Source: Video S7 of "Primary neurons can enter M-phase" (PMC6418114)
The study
The authors force cultured mouse hippocampal neurons, 15 days in vitro, back into the cell cycle by expressing t1EK2 (truncated Cyclin E fused to Cdk2). They combine this with interference with cell cycle checkpoints and ask how far the cycle can go.

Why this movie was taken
It is one of several time-lapse recordings following single live neurons. The neuron expresses t1EK2, a dominant-negative p53 (p53DN), topoisomerase-2α (to help separate intertwined sister chromatids), RFP and H2B-EGFP. RFP (red) shows cell shape; H2B-EGFP (green, yellow where it overlaps red) marks chromatin. The inset at right enlarges the H2B-EGFP signal. Neurons were treated with monastrol (Eg5 inhibitor, 100 µM, to synchronise at prometaphase) on the day of transfection; one day later it was washed out and caffeine (3 mM) added to inhibit G2 checkpoint signalling. 20x objective, one image every 45 min; printed clock in minutes, 0 to 855. No scale bar is given.

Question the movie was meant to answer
After this treatment, what happens over time to the neuron's chromatin, cell body and processes?

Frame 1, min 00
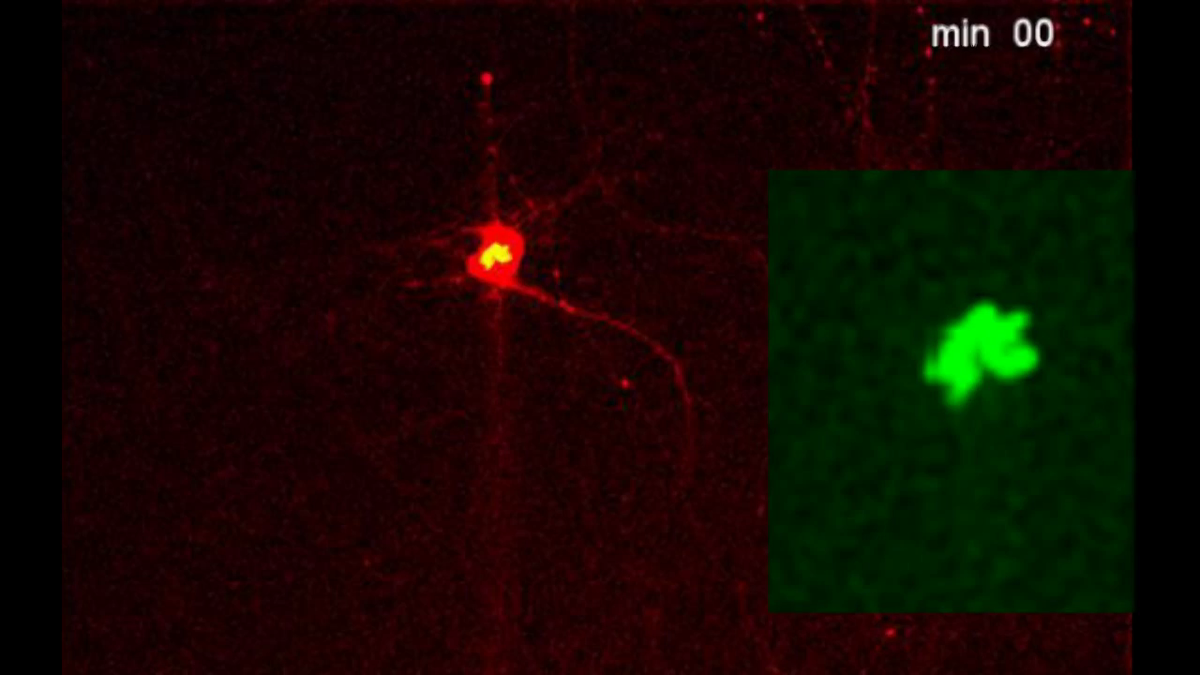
A hippocampal neuron at this age is normally permanently postmitotic: its chromatin stays decondensed in a round interphase nucleus, and its microtubules support dendrites and an axon instead of a spindle. Here t1EK2 supplies the Cyclin E/Cdk2 activity that drives S-phase entry, and p53DN blunts the p53 arrest and death response. Caffeine, which inhibits ATM/ATR, should relieve the G2 block on Cdk1, while extra topoisomerase-2α should help untangle replicated sister DNA. Monastrol blocks Eg5, the kinesin that pushes spindle poles apart, so its washout should let a cell held in prometaphase try to build a bipolar spindle. The test is whether a cell with a neuron's architecture can then align, separate and divide its chromosomes.

The neuron already appears to be in a mitosis-like state. H2B-EGFP marks a dense, lobed clump with knobby projections, and RFP-filled cytoplasm surrounds it with no smooth nuclear outline, as expected of condensed chromosomes in prometaphase. Pyknotic condensation in a dying cell could look similar, but the lobed outline argues against it, and later frames should decide. The soma is compact yet still bears neurites, including one long, curving process and several finer ones, so entering this state has not erased its neuronal form. Some thin branches look beaded, possibly an early sign of stress.

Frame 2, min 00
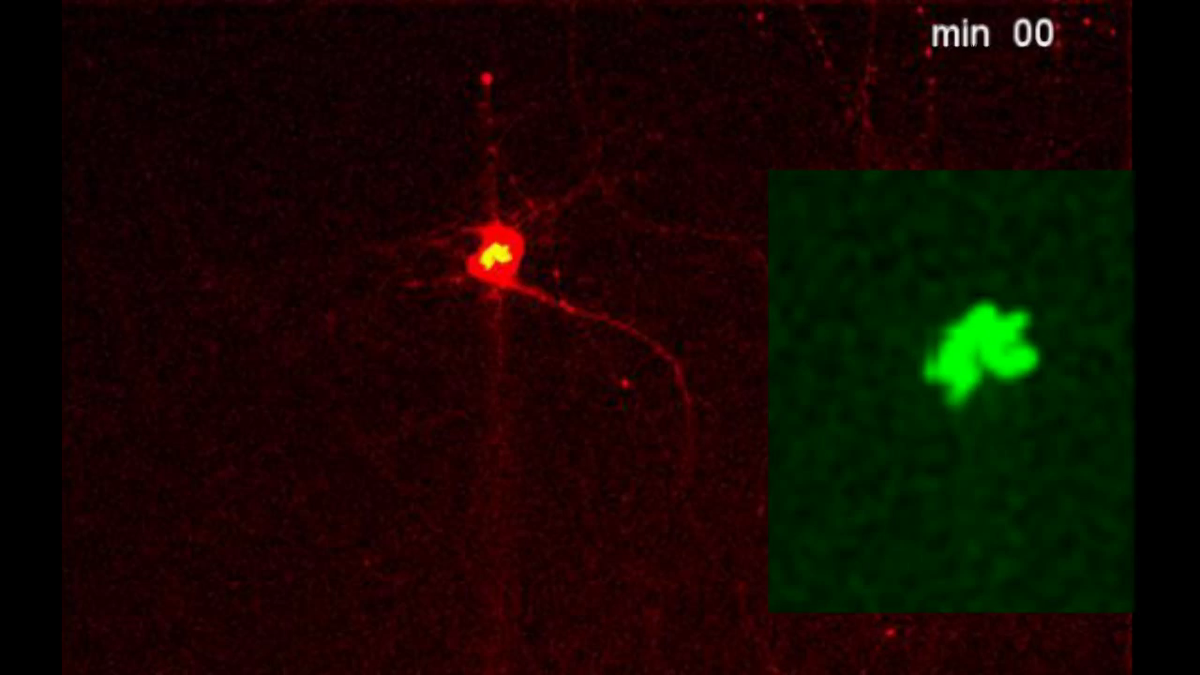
The neuron has not changed, because this is the same time point shown again: the clock still reads 00, and the condensed chromatin, soma and neurites match the previous view. No biological time has passed, so the frame cannot tell us whether the chromosomes are held in prometaphase or moving toward alignment, and it neither supports nor weakens the mitotic reading over pyknosis. The next recorded image, 45 minutes later, is the first that can. If the H2B-EGFP clump is a set of mitotic chromosomes attached to a working spindle, it should reshape into a plate or split in two, whereas a dying nucleus would be expected to round up, shrink or break into smooth balls.

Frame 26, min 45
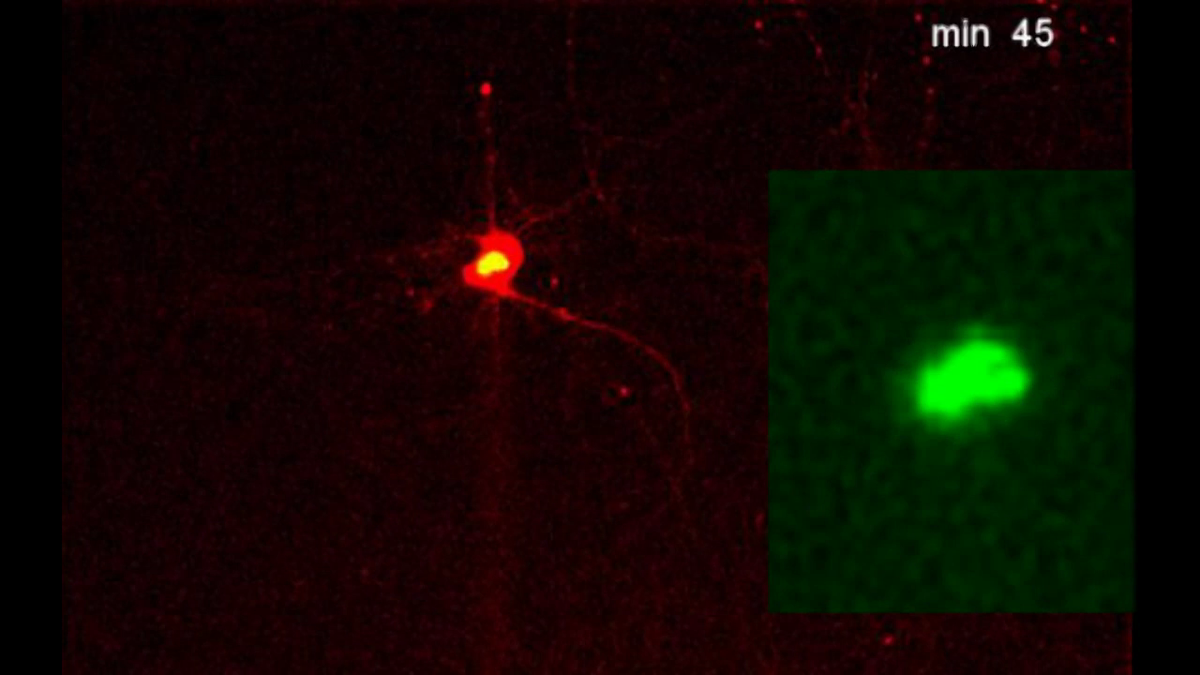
The neuron's chromosomes remain one undivided mass 45 minutes on, with only weak evidence of rearrangement. The H2B-EGFP arms and deep notch have merged into a smoother, slightly more elongated body, but its end-to-end length and footprint have hardly changed, so the chromatin has not measurably compacted. The image has also lost focus, and blur alone would hide much of the notch. Chromosomes moving from a prometaphase tangle toward a rough metaphase-like alignment would fit, as Eg5 recovers after monastrol washout and spindle microtubules pull on kinetochores. No spindle is labelled, though, and the mass is too thick and uneven to call a plate. Chromosome clumping in a stalled mitosis or early pyknosis could look the same. The chromatin has neither split nor broken into balls, so the choice stays open.

The soma remains compact and keeps its long curving process and the bead-tipped one opposite, so the neuron has not pulled in its main neurites to round up. Some fine branches beside the soma look more broken and punctate, possibly reflecting local cytoskeletal stress.

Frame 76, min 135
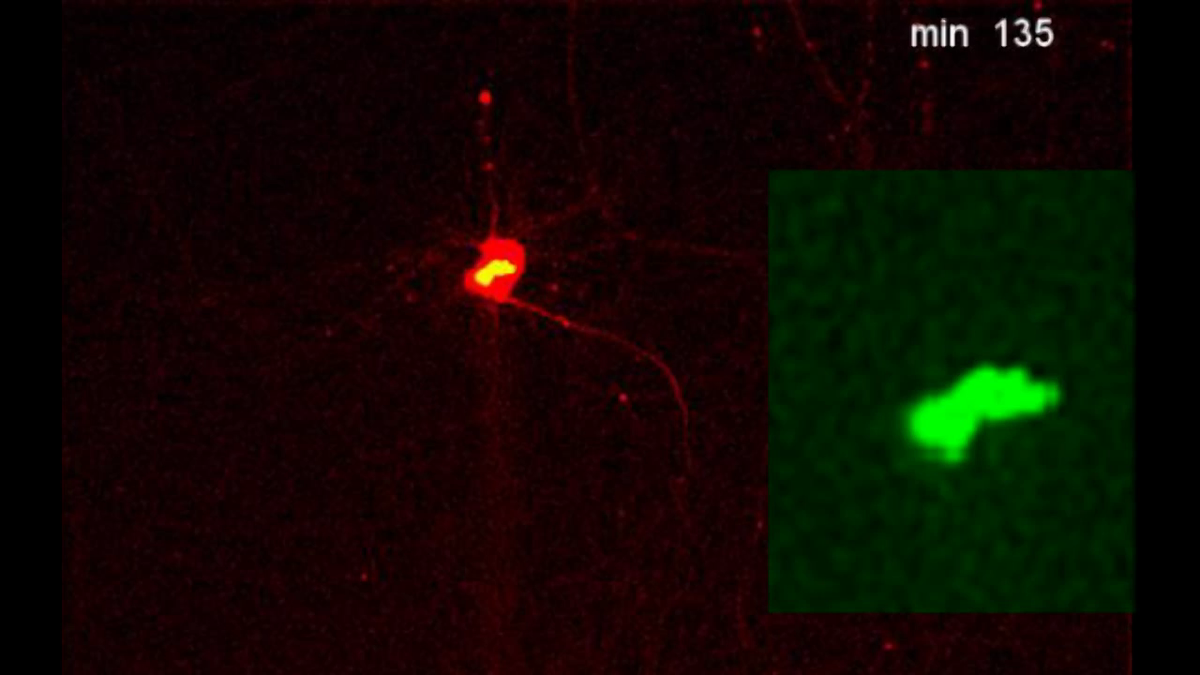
The neuron's chromosomes are being drawn out along one axis. By min 135 the H2B-EGFP mass is about 30% longer than at min 45 and slimmer, with two unequal lobes joined by a broad waist and small knobs at its edges. Part of the crispness is better focus, but the lengthening is real. Its persistently irregular, arm-like outline favours condensed mitotic chromosomes over pyknosis, where chromatin should round up and smooth out.

Two readings remain: a bent, imperfect metaphase-like plate seen edge-on, or sister sets starting to part while still tangled or cohesive. No gap has opened, so anaphase is not shown. In most cultured mammalian cells, Eg5-inhibitor washout leads to anaphase within an hour or two, so this neuron is probably slow, perhaps held by the spindle checkpoint.

The soma and long curving process persist. The bead-tipped neurite is varicose, but faint RFP still runs between its beads much as at the start, so it has not come apart.

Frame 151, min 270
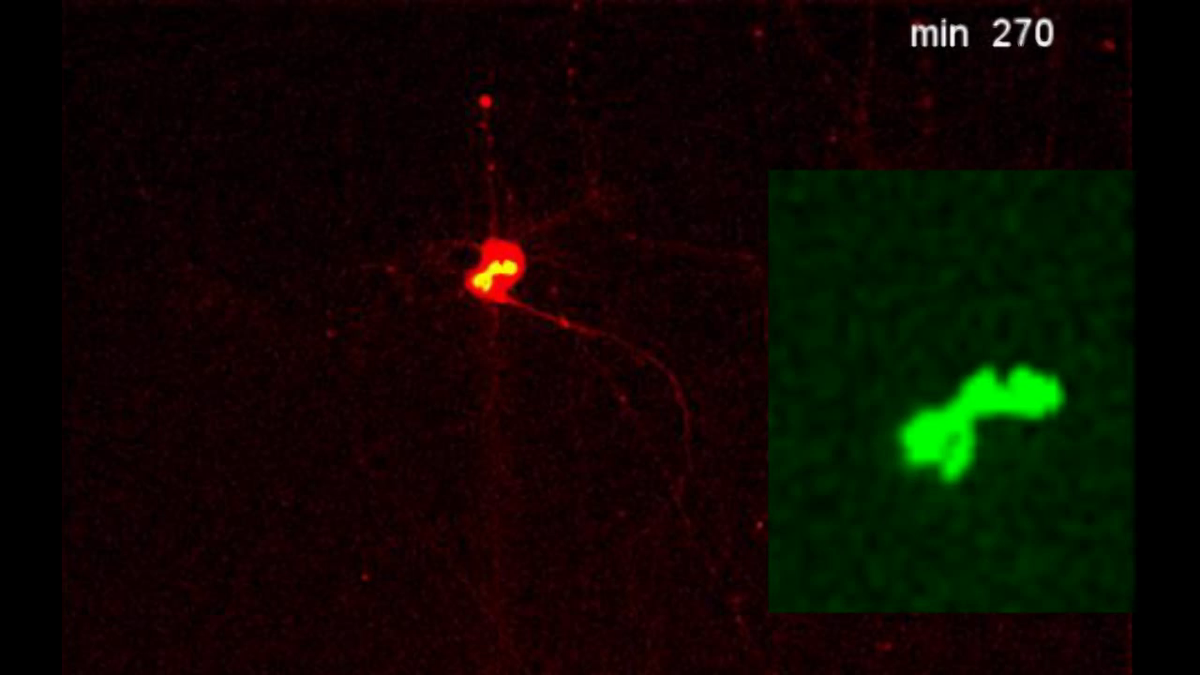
The neuron's condensed chromosomes are slowly being pulled into two groups while staying joined. Between min 135 and 270 the waist in the H2B-EGFP mass narrows by about a third, the centres of the two lobes move some 20% farther apart, and a notch deepens in the lobe nearer the bead-tipped neurite. From the other lobe, nearer the base of the long process, an arm grows out through min 225, then lies back against it, leaving a slit. The arm is probably a bundle of chromosomes, since single ones would be hard to resolve here.

Sustained remodelling into arms further weakens pyknosis. It is also far too gradual for normal anaphase, in which sisters part within minutes of cohesin cleavage. More likely, spindle or other cytoskeletal forces are stretching chromosomes still held by cohesion or tangled DNA, perhaps on a disorganised or multipolar spindle; without a spindle marker this is a guess.

The soma shows no furrow and keeps its long process. The bead-tipped neurite also persists, with faint thread linking its beads.

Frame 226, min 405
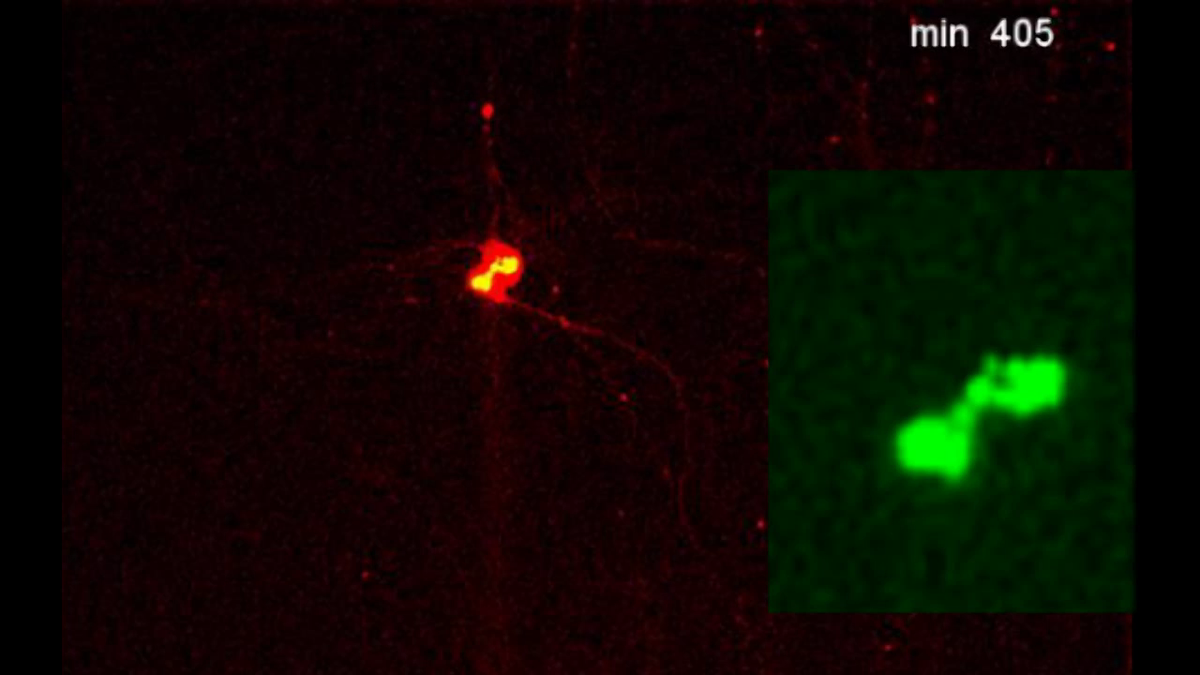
The neuron's chromosomes are gathering into two compact, similar-sized masses that keep moving apart, tied together by a thinning chromatin bridge. The H2B-EGFP slit closes by min 360 as the side arm folds into its lobe, while the notch in the other lobe is spanned by a bead to form a small loop. Between min 360 and 405 the bridge becomes a beaded strand.

This is the most anaphase-like arrangement so far. The centres of the masses move about 16% farther apart over this interval, nearly as fast as before. The soma meanwhile becomes about a tenth smaller in RFP outline, so chromatin now spans about 86% of its extent along this axis, against about 71% at min 270. The masses are therefore approaching opposite edges of the cell, and little room remains for further separation. The beads are probably lagging chromosomes or stretched, still-entangled sister DNA, suggesting that added topoisomerase-2α has not resolved every link. Equal sharing of sisters is not shown, and uneven clustering during a failed mitosis, or early nuclear fragmentation, remains possible.

No cleavage furrow crosses the bridge. The long process persists, while the bead-tipped neurite shortens slightly.

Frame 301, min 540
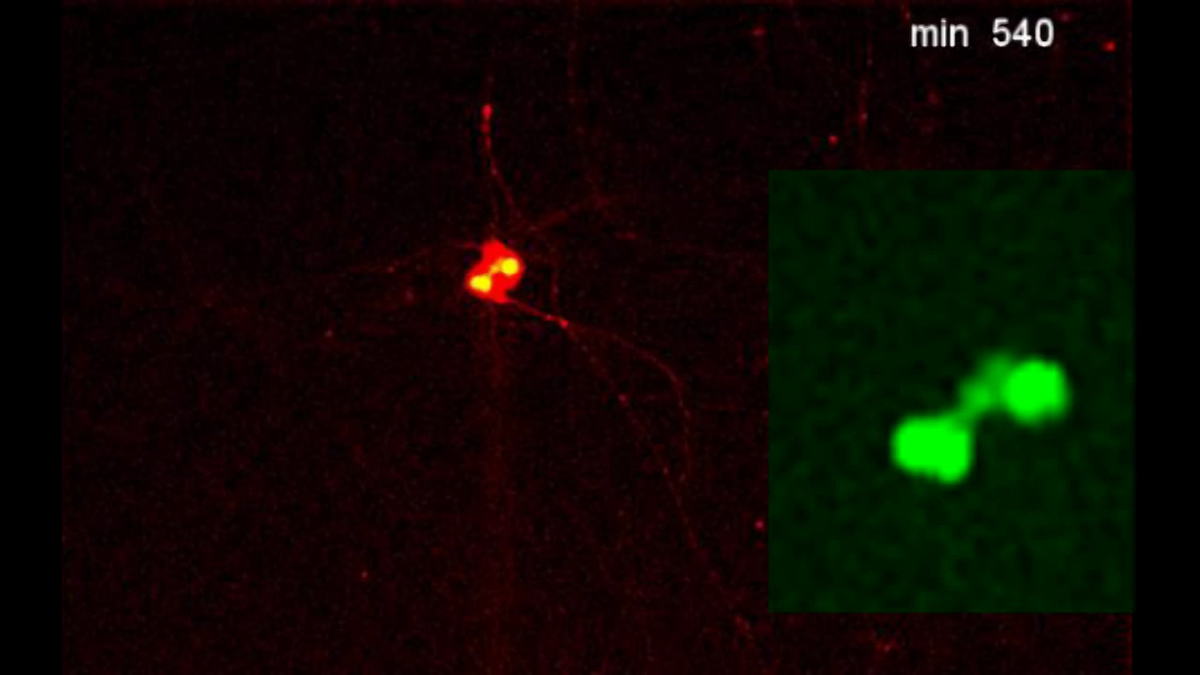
The neuron's chromatin pauses as a bridged pair whose outer ends lie almost at the soma's edges. From min 405 to 495 the centres of the two H2B-EGFP masses move only about 3% farther apart, and the small loop beside the mass near the bead-tipped neurite closes and reopens, so linked chromatin is still being rearranged. With chromatin spanning about 86% of the soma, nearness to the cortex could limit separation as readily as weak spindle force. At min 540 that mass looks like a smooth ball and the bridge beside it dims, though a faint strand still joins the two. Some bridge chromatin may have been drawn into the mass, but the other mass stays sharp, so this end may have tilted out of focus; one image of a smooth ball is weak evidence for pyknosis.

Neither mass swells as a re-forming nucleus would, although the H2B-EGFP display is too saturated to show whether the chromatin is decondensing.

The soma shows no furrow or blebbing, which argues against advanced apoptosis. Its neurites change instead: the outer part of the bead-tipped one fills with RFP by min 450 and its inner part now curves, while a fine beaded branch becomes visible leaving the long process at a varicosity near the soma. Cytoplasm may be redistributing into thin processes, or they may have come into focus.

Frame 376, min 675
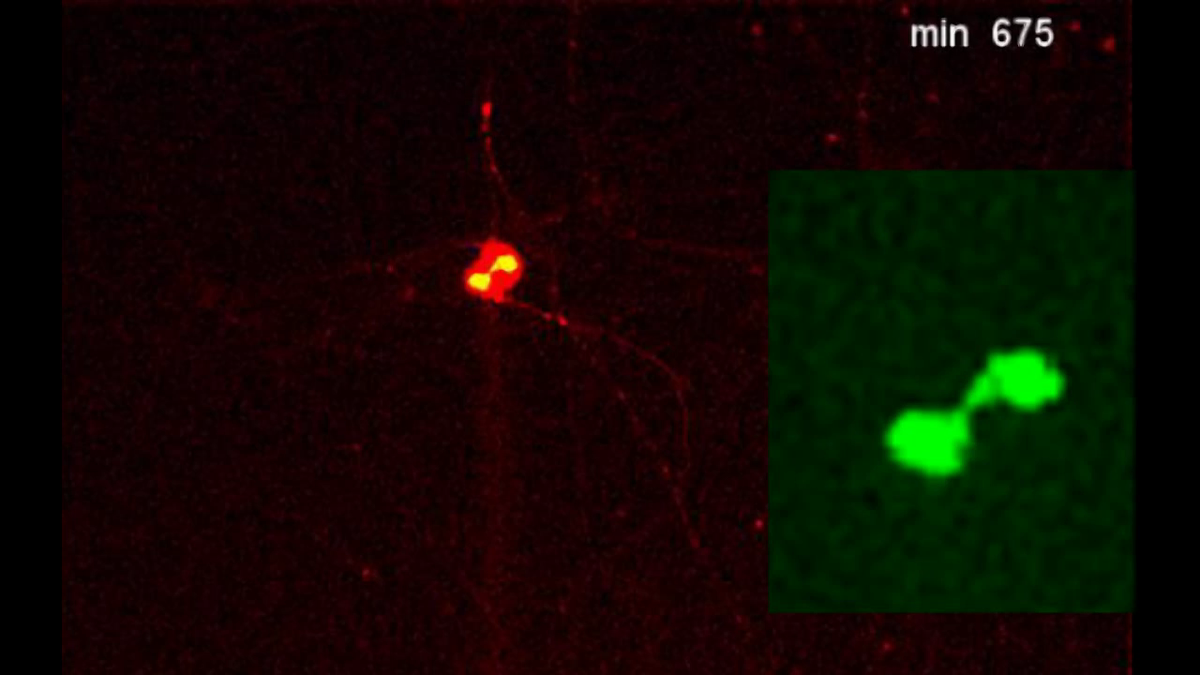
The neuron's chromosomes remain a bridged pair with almost no further separation, while the bridge itself thins. Between min 540 and 675 the two H2B-EGFP masses move only about 5% farther apart, but the waist between them narrows by nearly half. The diffuse chromatin beside the mass near the bead-tipped neurite gathers into a narrow, continuous strand. That mass again has a knobby, angular outline, which argues against a lasting collapse into a smooth pyknotic ball.

A bridge lasting more than four hours suggests sister DNA that is still entangled or cohesive. Because the masses already lie close to opposite soma edges, limited space as well as weak spindle force could leave it unbroken. Neither mass swells, so there is no sign of nuclear re-formation by size, though saturated signal would hide changes in density. A slowly dying cell with condensed chromatin is still possible.

The soma remains one undivided body with no furrow between the masses. Its outline looks fuller than at min 630, but evenly so in a single image, which could reflect focus or brightness more than rounding. The main processes persist, and the fine beaded branch beside the long process is still visible.

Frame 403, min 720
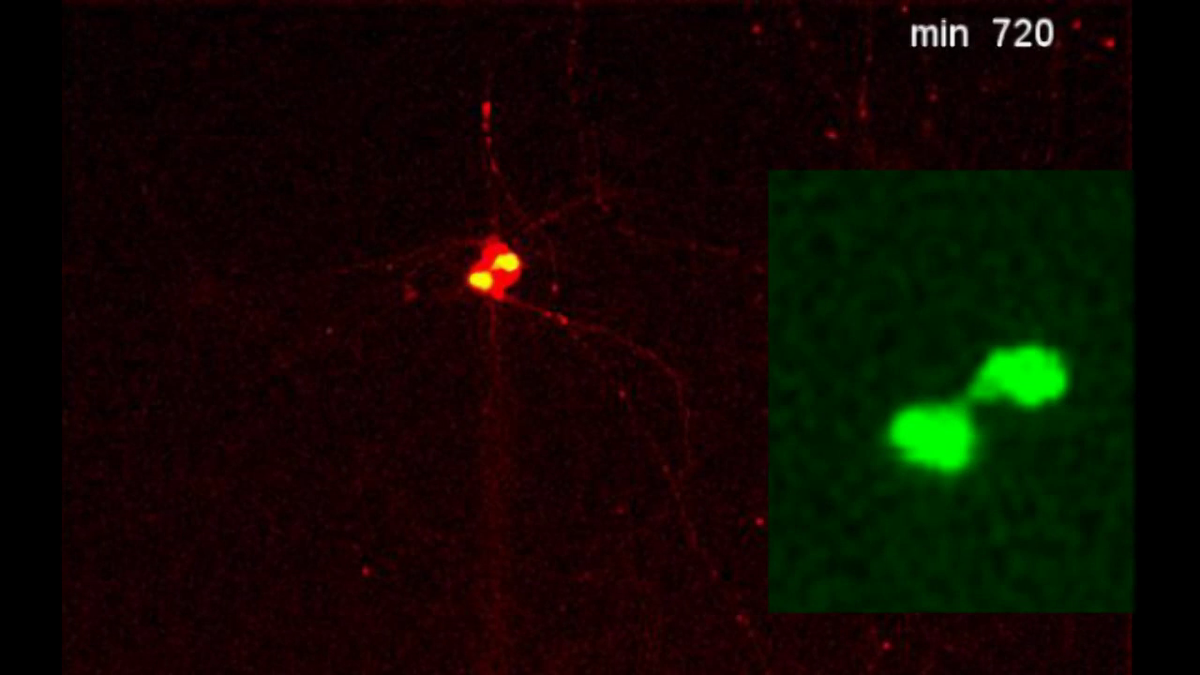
The neuron's chromatin bridge is weakening, but the two chromosome masses are not moving farther apart. By min 720 the H2B-EGFP strand is dimmest beside the mass near the base of the long process, while its other end has become a broad wedge merging into the mass near the bead-tipped neurite. Linking chromatin is probably recoiling or being drawn toward that second mass, perhaps as some entangled sister DNA is released or stretched too thin to see. A faint link remains, and the soft halo around the first mass suggests that defocus adds to the dimming, so a break is not shown.

Thinning without separation is not what anaphase spindle elongation would produce, but here the chromatin pair already spans about nine tenths of the soma, so the masses could hardly move farther unless the cell elongated. Both masses stay compact, so there is still no sign of nuclear re-formation.

The soma does not elongate or furrow. Cytoplasm lies on either side of the bridge, where a cleavage furrow would have to pinch inward, and its outline resembles that of min 630. The main neurites persist.

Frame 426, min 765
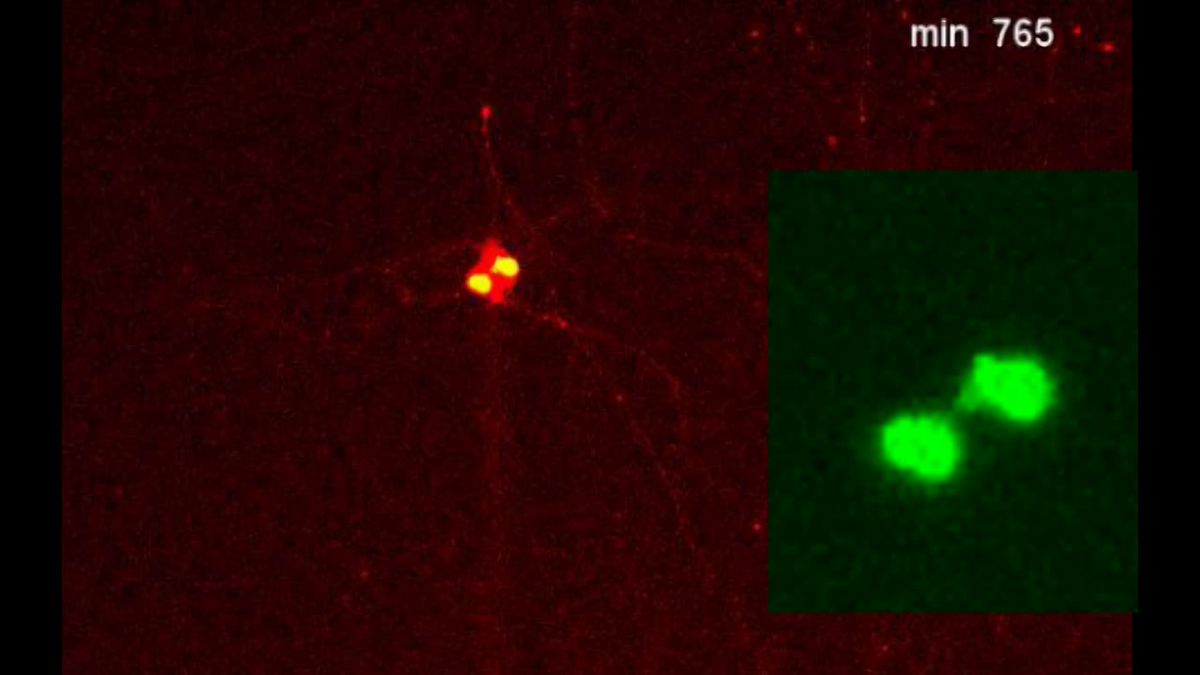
The neuron's chromatin bridge has almost parted, yet the two chromosome masses keep the same spacing. By min 765 the H2B-EGFP strand is faint beside the mass near the base of the long process, and what remains is a dim, shortened stub on the mass near the bead-tipped neurite. The gap in bright chromatin has roughly doubled since min 720, to about a seventh of the distance between the mass centres. Linking chromatin probably retracted toward the stub's mass, either because the last entangled DNA was resolved, perhaps with help from topoisomerase-2α, or because an overstretched strand broke. The remaining signal is above background, and blur from the two masses could supply it or hide a fine thread, so complete separation is likely but unproven.

Both masses are now compact and within about 10% of each other in area, but neither swells into a nucleus. The faint mottling inside them appears just as the image rendering changes, so it cannot be called decondensation. Similar size does not show equal sharing of chromosomes, and slow nuclear fragmentation could still give two such bodies.

The soma still spans both masses without a furrow, so there is no sign of cytokinesis. Its main neurites persist. Their fainter look is hard to judge because the RFP background is raised in this image.

